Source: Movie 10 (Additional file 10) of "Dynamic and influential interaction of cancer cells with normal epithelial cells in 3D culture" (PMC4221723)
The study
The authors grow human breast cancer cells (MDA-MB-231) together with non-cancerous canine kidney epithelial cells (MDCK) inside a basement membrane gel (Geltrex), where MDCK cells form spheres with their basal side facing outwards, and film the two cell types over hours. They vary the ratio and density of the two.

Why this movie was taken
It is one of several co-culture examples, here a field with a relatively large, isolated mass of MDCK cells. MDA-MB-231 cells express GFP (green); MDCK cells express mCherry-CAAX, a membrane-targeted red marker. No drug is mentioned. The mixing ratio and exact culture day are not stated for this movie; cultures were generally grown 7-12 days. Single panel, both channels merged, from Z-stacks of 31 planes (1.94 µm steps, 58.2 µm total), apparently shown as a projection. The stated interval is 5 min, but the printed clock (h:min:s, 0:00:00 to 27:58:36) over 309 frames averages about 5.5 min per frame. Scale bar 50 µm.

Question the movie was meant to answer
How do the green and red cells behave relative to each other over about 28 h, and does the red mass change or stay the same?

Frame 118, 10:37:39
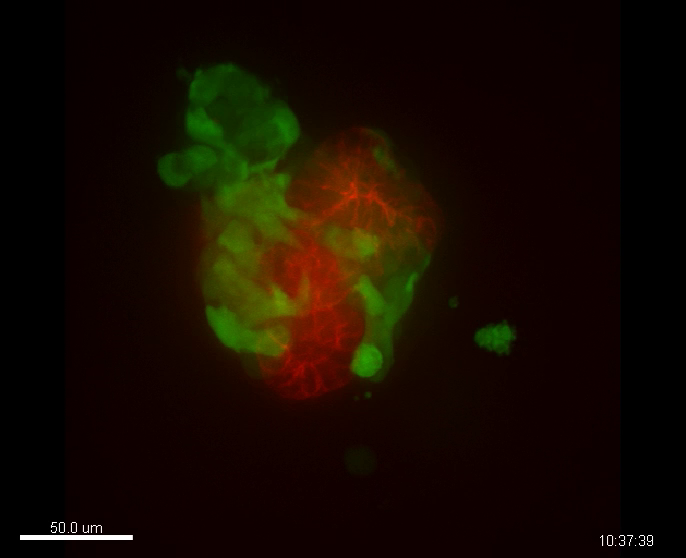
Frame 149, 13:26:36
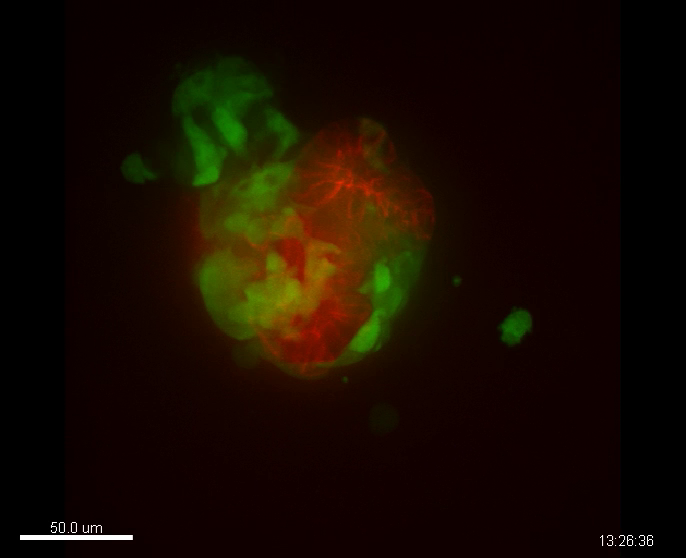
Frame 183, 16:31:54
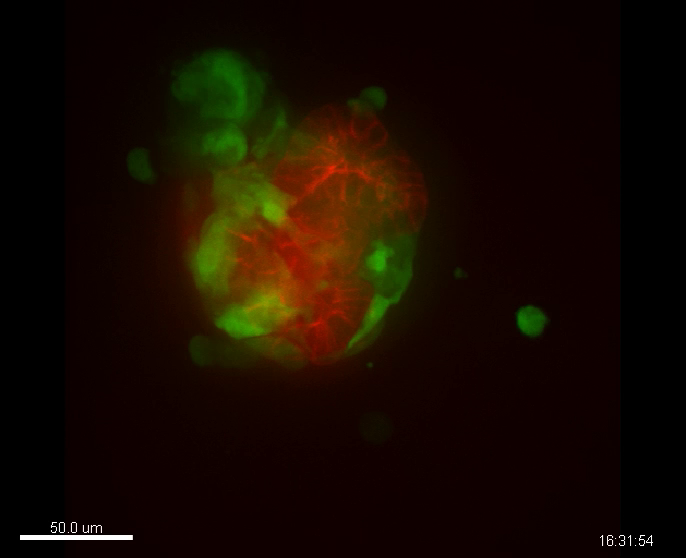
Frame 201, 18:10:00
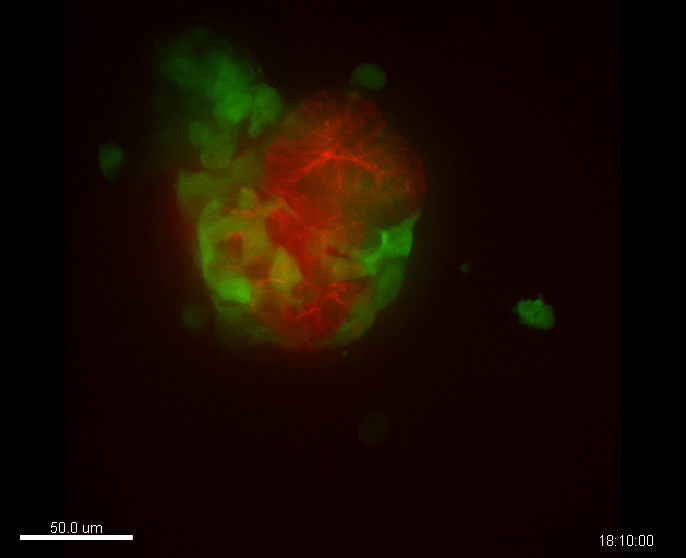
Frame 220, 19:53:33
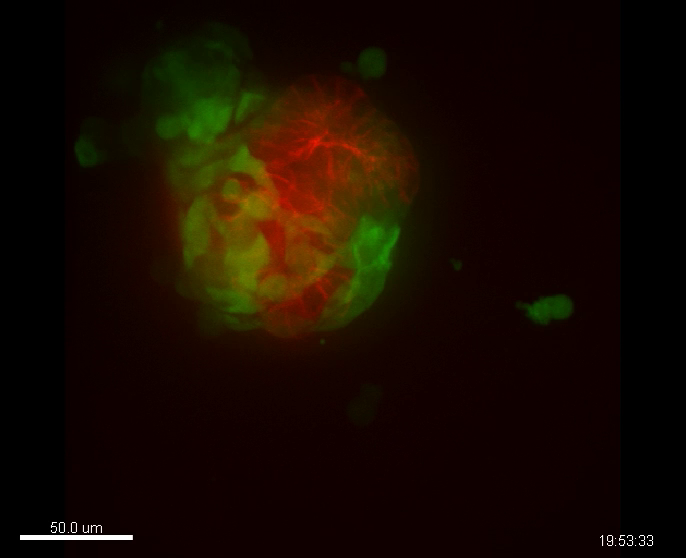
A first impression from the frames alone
A cancer cell in an apparent mCherry-outlined pocket at the epithelial edge is later displaced outward, as if expelled. Seen: from about 10 to 15 h a dim GFP cell lies within the contour of the upper lobe, and around frames 141-159 mCherry-CAAX lines run beside or around it like the walls of neighbouring MDCK cells. By frames 168-183 it protrudes and rounds up, and later it sits outside while the lobe edge looks smooth. The notes read this as a surface cell loosening its hold. Known: epithelia can extrude abnormal neighbours. Inference: the cancer cell may have wedged between MDCK cells, or into a shallow pocket, and been squeezed out. This would be a failed infiltration, and the closest the movie comes to showing one. A flat cell seen through the curved rim would look similar.

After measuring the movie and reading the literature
Cancer cell crosses epithelial lobe edge and detaches
One breast cancer cell seemed to sit in a pocket at the edge of a ball of epithelial cells and then be pushed out, but the pocket's apparent walls were still there after it left, so it more likely moved over the ball's surface and let go.

The test that would settle this, looking at single planes or side sections, cannot be run: only a projection exists. This is one event in one movie.

The movement is real. A dim cancer cell overlaps the upper epithelial lobe, with its centroid about 2.5-5 um inside the red outline at f95-155, reaching the edge at about f165 and about 8 um outside by f200. Its footprint outside the outline goes from 0.17 at f154 to 1.0 at f198. Repeated frames, drift and bleed-through do not explain it.

The pocket is where the reading weakens. Before the overlap, green signal lies outside the same rim, so the cell most likely came from the outer, basal side; continuity is by eye. If the red lines were walls parted by the cancer cell, they should close up as it leaves. The pattern seen at f150 instead remains in 7 of 7 later frames, correlation 0.72-0.82, above every displaced-patch null. They look like ordinary side walls of MDCK cells.

Several measurements do not help or go the other way. Green lying across the walls beats its null in only 3 of 18 frames, all shortly before exit. The walls were not yet there at f102 and had appeared by f132, so the epithelium rearranged during the stay. Red under the cell is mostly a little weaker than at the same depth elsewhere, as a dent or a wedge would give. My earlier sign that part of the cell always reached past the rim depends on the threshold, from 0 to 17 of 17 frames, and is dropped.

The lobe edge fills out by about 2 um, but before exit and in neighbouring sectors too, so squeezing is not shown. I put surface crawling seen through the projection at about 70%, a shallow dent that refills at 20%, and a true wedge expelled at 8%. Force and mechanism are untested. The cell stays intact and later lies near the rim again, by eye. In one of five other movies a dim cell overlaps a sphere and is later outside; the other four could not be tested.

The source paper reports surface contact with repeated attachment and detachment, and states that these cancer cells do not integrate into MDCK masses; its electron micrographs show a deformed basal side. It does not describe this cell. The event is best taken as an example of that reported behaviour.

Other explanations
(a) Shallow dent or groove that MDCK cells refill while the cell moves on (about 20%). For: walls appear between f102 and f132; the red edge in the sector goes from 19.0-19.8 um (f95-110) to 21.0-21.6 um (f120-150); weaker red under the cell; the paper's Figure 4H shows a deformed basal side at such contacts. Against: edge growth precedes exit by 15-45 frames and neighbouring sectors also grow; red-green anti-correlation at f96-120 is inside the null (p 0.24-0.42).
(b) Wedged between MDCK cells and squeezed out (about 8%). For: lines beside and outside part of the cell at f132-150, weaker red under it. Against: wall pattern does not close on exit (7 of 7), late crossing (3 of 18), and the paper's general statement that MDA-MB-231 cells were not integrated.
(c) Two cancer cells read as one: cannot be excluded; two GFP bodies joined by a bridge at about f124-156. It would undermine the single-cell story and compounds with any of the above.
(d) Drift, repeated frames, bleed-through (about 2%): do not produce the movement or walls.

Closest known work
PMC4221723 (source, passages opened): same cells and gel; reports repeated attachment and detachment at the MDCK surface and no integration. What is left as new: only this cell's track and the refilling of the edge, n = 1. PMC7373425 (passages around search terms opened; only a methods passage came back, nothing on expulsion). Listings only, not opened: PMC8752856, PMC6018119 and PMC6224566, extrusion of transformed cells that begin inside an epithelium; here GFP is first seen outside.

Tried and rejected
Rim-reach test: looked positive at one threshold but ran from 0 to 17 of 17 across thresholds; dropped. High-passed correlation without a null replaced by checks. Depth-matched red test kept only as weak evidence for displacement, because the control sector differs. Edge regrowth as squeezing rejected: it precedes exit and occurs in nearby sectors. Behaviour after f205 is by eye.

